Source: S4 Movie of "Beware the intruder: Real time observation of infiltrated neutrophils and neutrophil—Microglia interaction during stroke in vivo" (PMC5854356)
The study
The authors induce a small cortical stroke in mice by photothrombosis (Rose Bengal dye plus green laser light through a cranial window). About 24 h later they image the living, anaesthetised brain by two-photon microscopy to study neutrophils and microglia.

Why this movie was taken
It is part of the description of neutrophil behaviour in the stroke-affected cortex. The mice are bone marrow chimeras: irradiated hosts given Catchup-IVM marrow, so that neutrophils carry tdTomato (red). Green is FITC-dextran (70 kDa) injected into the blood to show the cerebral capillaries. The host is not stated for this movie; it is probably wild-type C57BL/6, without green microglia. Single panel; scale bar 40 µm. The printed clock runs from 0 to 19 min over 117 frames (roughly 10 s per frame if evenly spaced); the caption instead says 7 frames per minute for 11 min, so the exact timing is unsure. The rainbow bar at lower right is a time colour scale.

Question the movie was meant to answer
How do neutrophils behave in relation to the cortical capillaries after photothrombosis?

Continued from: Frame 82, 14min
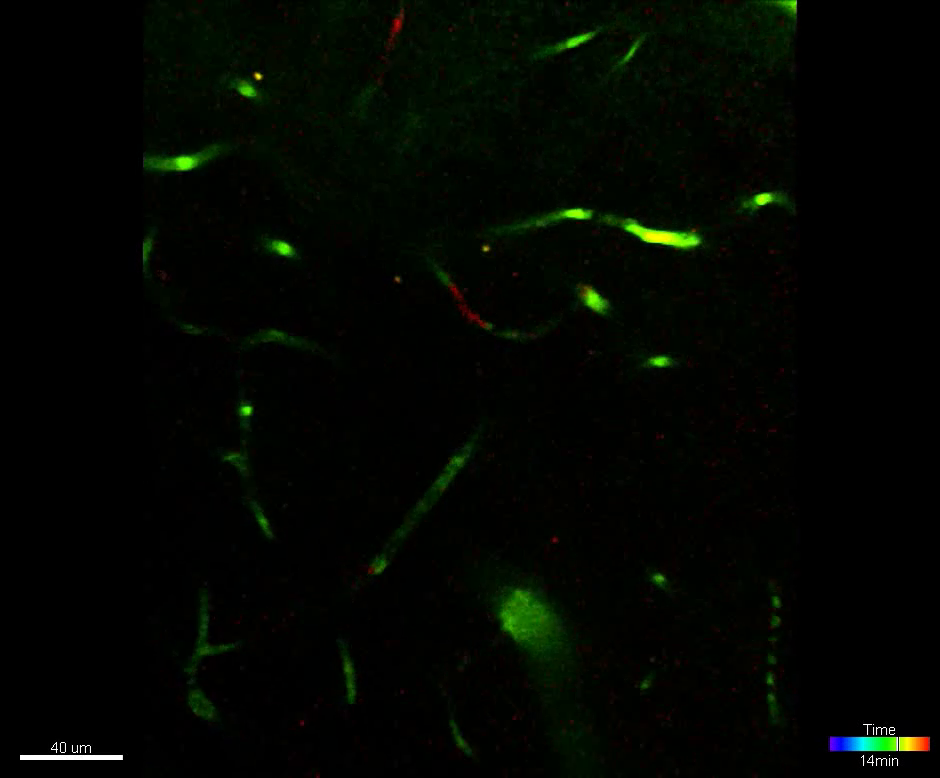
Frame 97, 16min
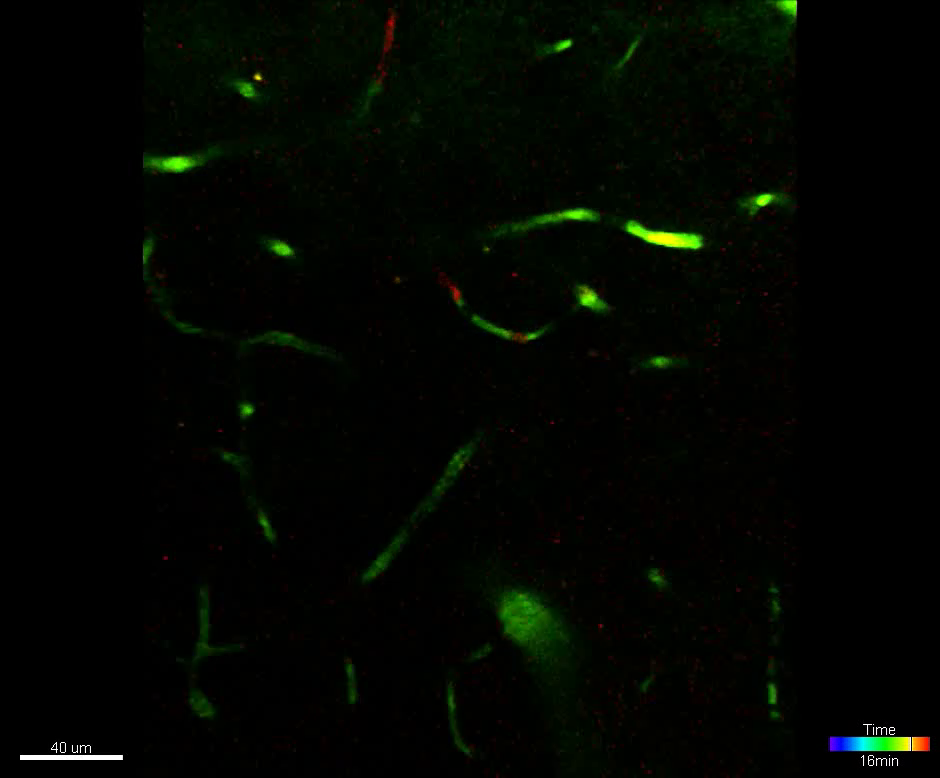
The neutrophil in the U-shaped capillary keeps retreating, so its reversal is sustained. The lower end of its tdTomato body backs roughly another 16 µm up the limb in two and a half minutes, with little tissue shift, and FITC-dextran fills the lumen behind it. That is near 6 µm/min, a plausible crawling pace, though weak reverse flow could also push it.

A smaller tdTomato signal appears on the floor of the U early in the interval and stays there, within a micrometre or so, while the first cell withdraws. Plasma separates the two, so this is probably a second neutrophil partly in the section, less likely a piece left by the first. It may be the trace that lay ahead of the first cell at about 3 min, hidden since then, but the link cannot be followed. Its independent standstill weakens the idea that one pressure change moves everything in the lumen.

In the diagonal capillary, a tdTomato-marked gap sits midway for some 40 s, shifting about 4 µm back toward the upper end, then plasma closes over it: a brief hold, then departure. The upper-edge neutrophil remains held, stretched over about 25 µm, and the dark body without tdTomato still interrupts plasma in the arching capillary. No neutrophil is seen crossing into tissue.

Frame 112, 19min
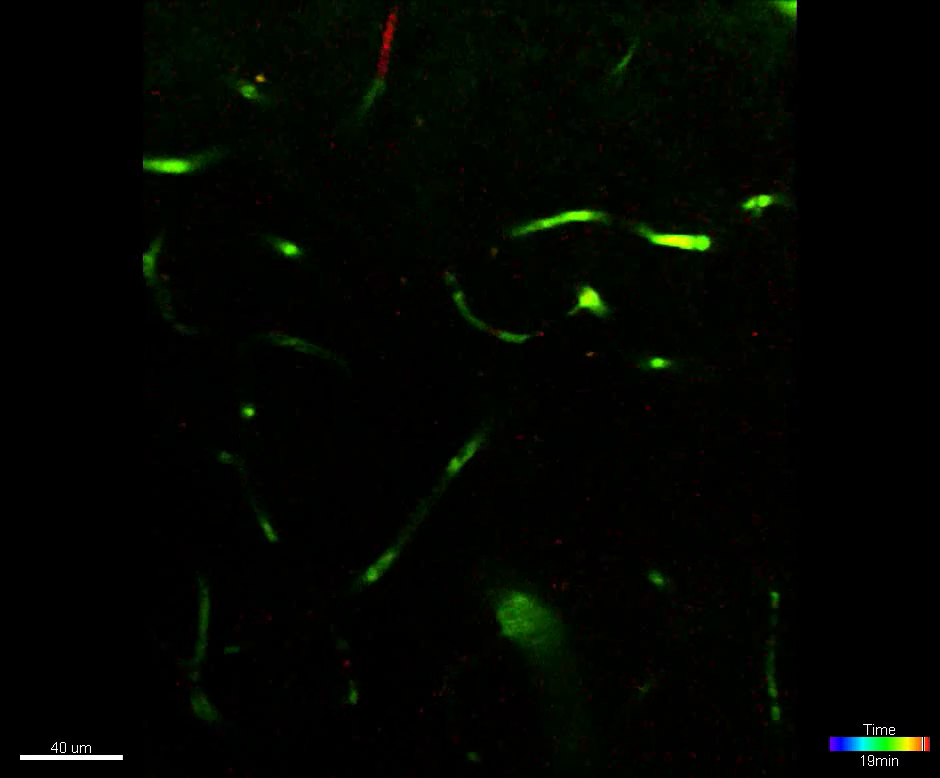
Both neutrophils in the U-shaped capillary now move the same way, so the shared-pressure idea regains some support. The first backs about another 9 µm up the limb in under two minutes, then leaves the section as FITC-dextran fills where it lay. The smaller tdTomato signal now follows it, sliding roughly 8 µm from the floor toward the limb in about two minutes and slowing. Weak reverse flow could move both; two cells crawling along the same endothelium fit as well.

The upper-edge neutrophil stays held, filling its lumen with a sharp plasma boundary at its lower end, so any pressure change does not dislodge it. In the short capillary near the large vessel, tdTomato appears in line with the lumen above a shortened plasma column, and plasma then begins to show on its far side too. A neutrophil entering this capillary is the likely reading, although the bright part is small and the depth may change here too.

The arching capillary remains blocked around its dark body without tdTomato, with bright, static plasma on both sides.

Across the movie, neutrophils creep, pause, reverse or lodge inside capillaries, and none is seen crossing into tissue.

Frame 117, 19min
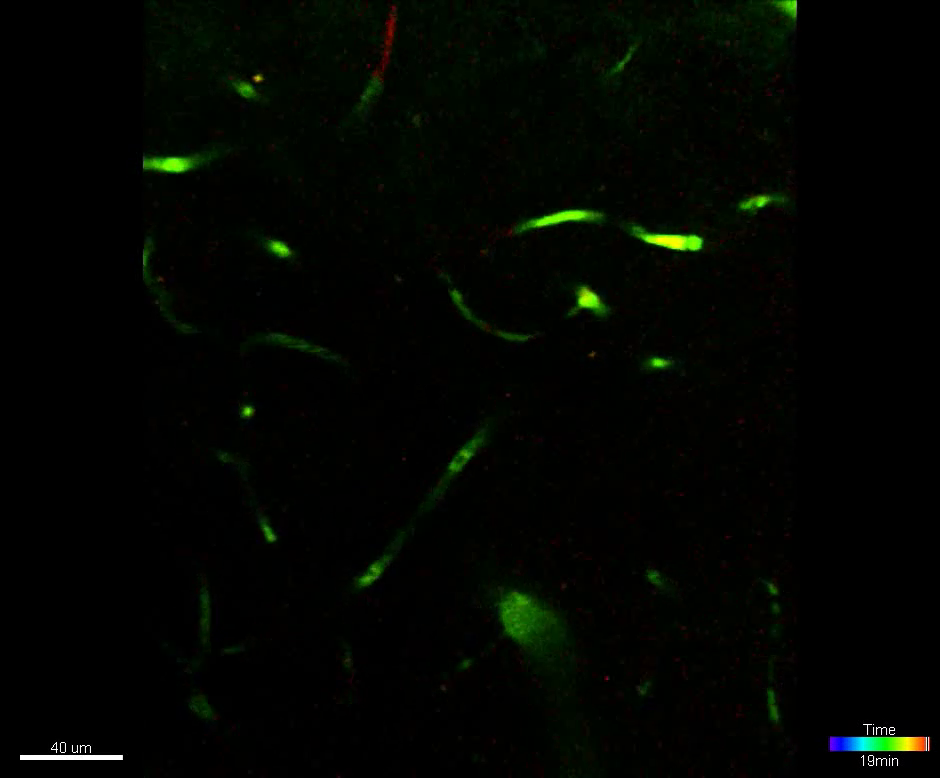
The possible new arrival in the short capillary near the large vessel is supported: its compact tdTomato signal slides about 5 µm along the lumen in 40 s, near 7 µm/min, while plasma refills behind it and shortens ahead of it. A neutrophil travelling along the tube fits best, although only part of it seems to lie in the section. In the last frames it fades along with the plasma ahead of it, so its exit cannot be scored.

The other neutrophils barely move in this last stretch of under a minute. The small tdTomato signal in the U shifts only 2-3 µm once tissue shift is allowed for. The upper-edge neutrophil keeps its plasma boundary; it looks thinner, probably because the depth changed.

Blood still flows nearby. A gently curved capillary shows fine oblique streaks in its plasma, as erythrocytes moving during the scan would produce, and the vertical capillary's plasma gaps rearrange. Holding therefore remains local rather than a general loss of flow; the arching capillary is still interrupted by its dark body without tdTomato.

Faint tdTomato at one end of the arching capillary, where plasma has drawn back in the last frame, could be a neutrophil entering, but is too brief to call. No neutrophil is seen crossing into tissue.

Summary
Neutrophils in this stroke-affected cortex travel through capillaries narrow enough to stretch them along the lumen, where they displace FITC-dextran plasma. Most arrive, move slowly or pause, and then leave the section, after which plasma refills the tube.

In the U-shaped capillary, a neutrophil creeps down the limb at 5-6 µm/min from about 4 min, slows on the floor at 9-13 min, and backs up the limb until it leaves the section near 18 min. Plasma and a dark gap next to it travel with it in both directions. A second, smaller tdTomato signal stays still at first and then follows. In the diagonal capillary, one neutrophil ascends from 6 min and reverses near 9 min; others then descend in turn, two of them present at once near 12 min. Neutrophils occupy the larger branched capillary's junction only briefly (5, 9 and 11 min), while one stays near the small branched capillary's junction for about 4 min. One at the upper edge is probably held throughout, although focus hides it at times.

Blood in the arching capillary creeps early, and from about 8 min a dark body without tdTomato interrupts it to the end, while the large vessel still appears to flow. Slow neutrophil transit and stalling are therefore local to particular capillaries.

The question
The movie answers partly. Neutrophils stay in line with capillary lumens, where they creep, pause, reverse, obstruct plasma locally and sometimes clear. The 5 and 14 min frames show the stretched neutrophil in the U; by 19 min plasma fills most of its former place. The 5 and 6 min frames show the junction blocked and then reopened, and the 19 min frame shows the held upper-edge cell against a sharp plasma boundary. The authors' companion movie shows neutrophils roaming outside vessels after the same lesion, so this field samples an intravascular phase.

No crossing into tissue is seen, but one thin, shifting section over 11-19 min cannot exclude it. Nor can the movie separate crawling from wedging or weak flow, or tie the behaviour to stroke without an uninjured control.

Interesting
1. Neutrophils reverse direction in the U and in the diagonal capillary. Near 13 min, the U reversal begins within about half a minute of neutrophils clearing from the diagonal capillary and from the short capillary beyond the U. Fluctuating pressure between connected capillaries could do this, but the second signal in the U stays still for two minutes, and a crawling cell that fills its tube would also drag plasma along. I am sure of the U reversal, unsure of its cause. Fast volumetric imaging with plasma tracer beads, with and without integrin blockade, would separate these.

2. The arching capillary stays blocked for over ten minutes by something that excludes plasma but carries no tdTomato. It might be packed erythrocytes, platelets or an unlabelled leukocyte, as chimeras can keep some host cells. In other stroke work neutrophils made up about half to two thirds of stalled capillaries (reviewed in PMC8787127), which leaves room for other plugs. The stall is clear, its cause is not. Tracing the whole vessel in three dimensions with platelet, erythrocyte and pan-leukocyte labels, then depleting neutrophils, would test it.

3. FITC-dextran is far brighter inside lumens than outside while neutrophils linger, so slow transit here may not require gross barrier failure to 70 kDa molecules. Confidence is low to moderate: a weak haze with small dark gaps lies in the tissue toward the upper edge, steps up when the depth of section changes and then declines, and it could be leaked dye or autofluorescence. The distance to the infarct is unknown. Imaging before dye injection, and smaller tracers followed for hours at measured distances from the infarct, would test it.

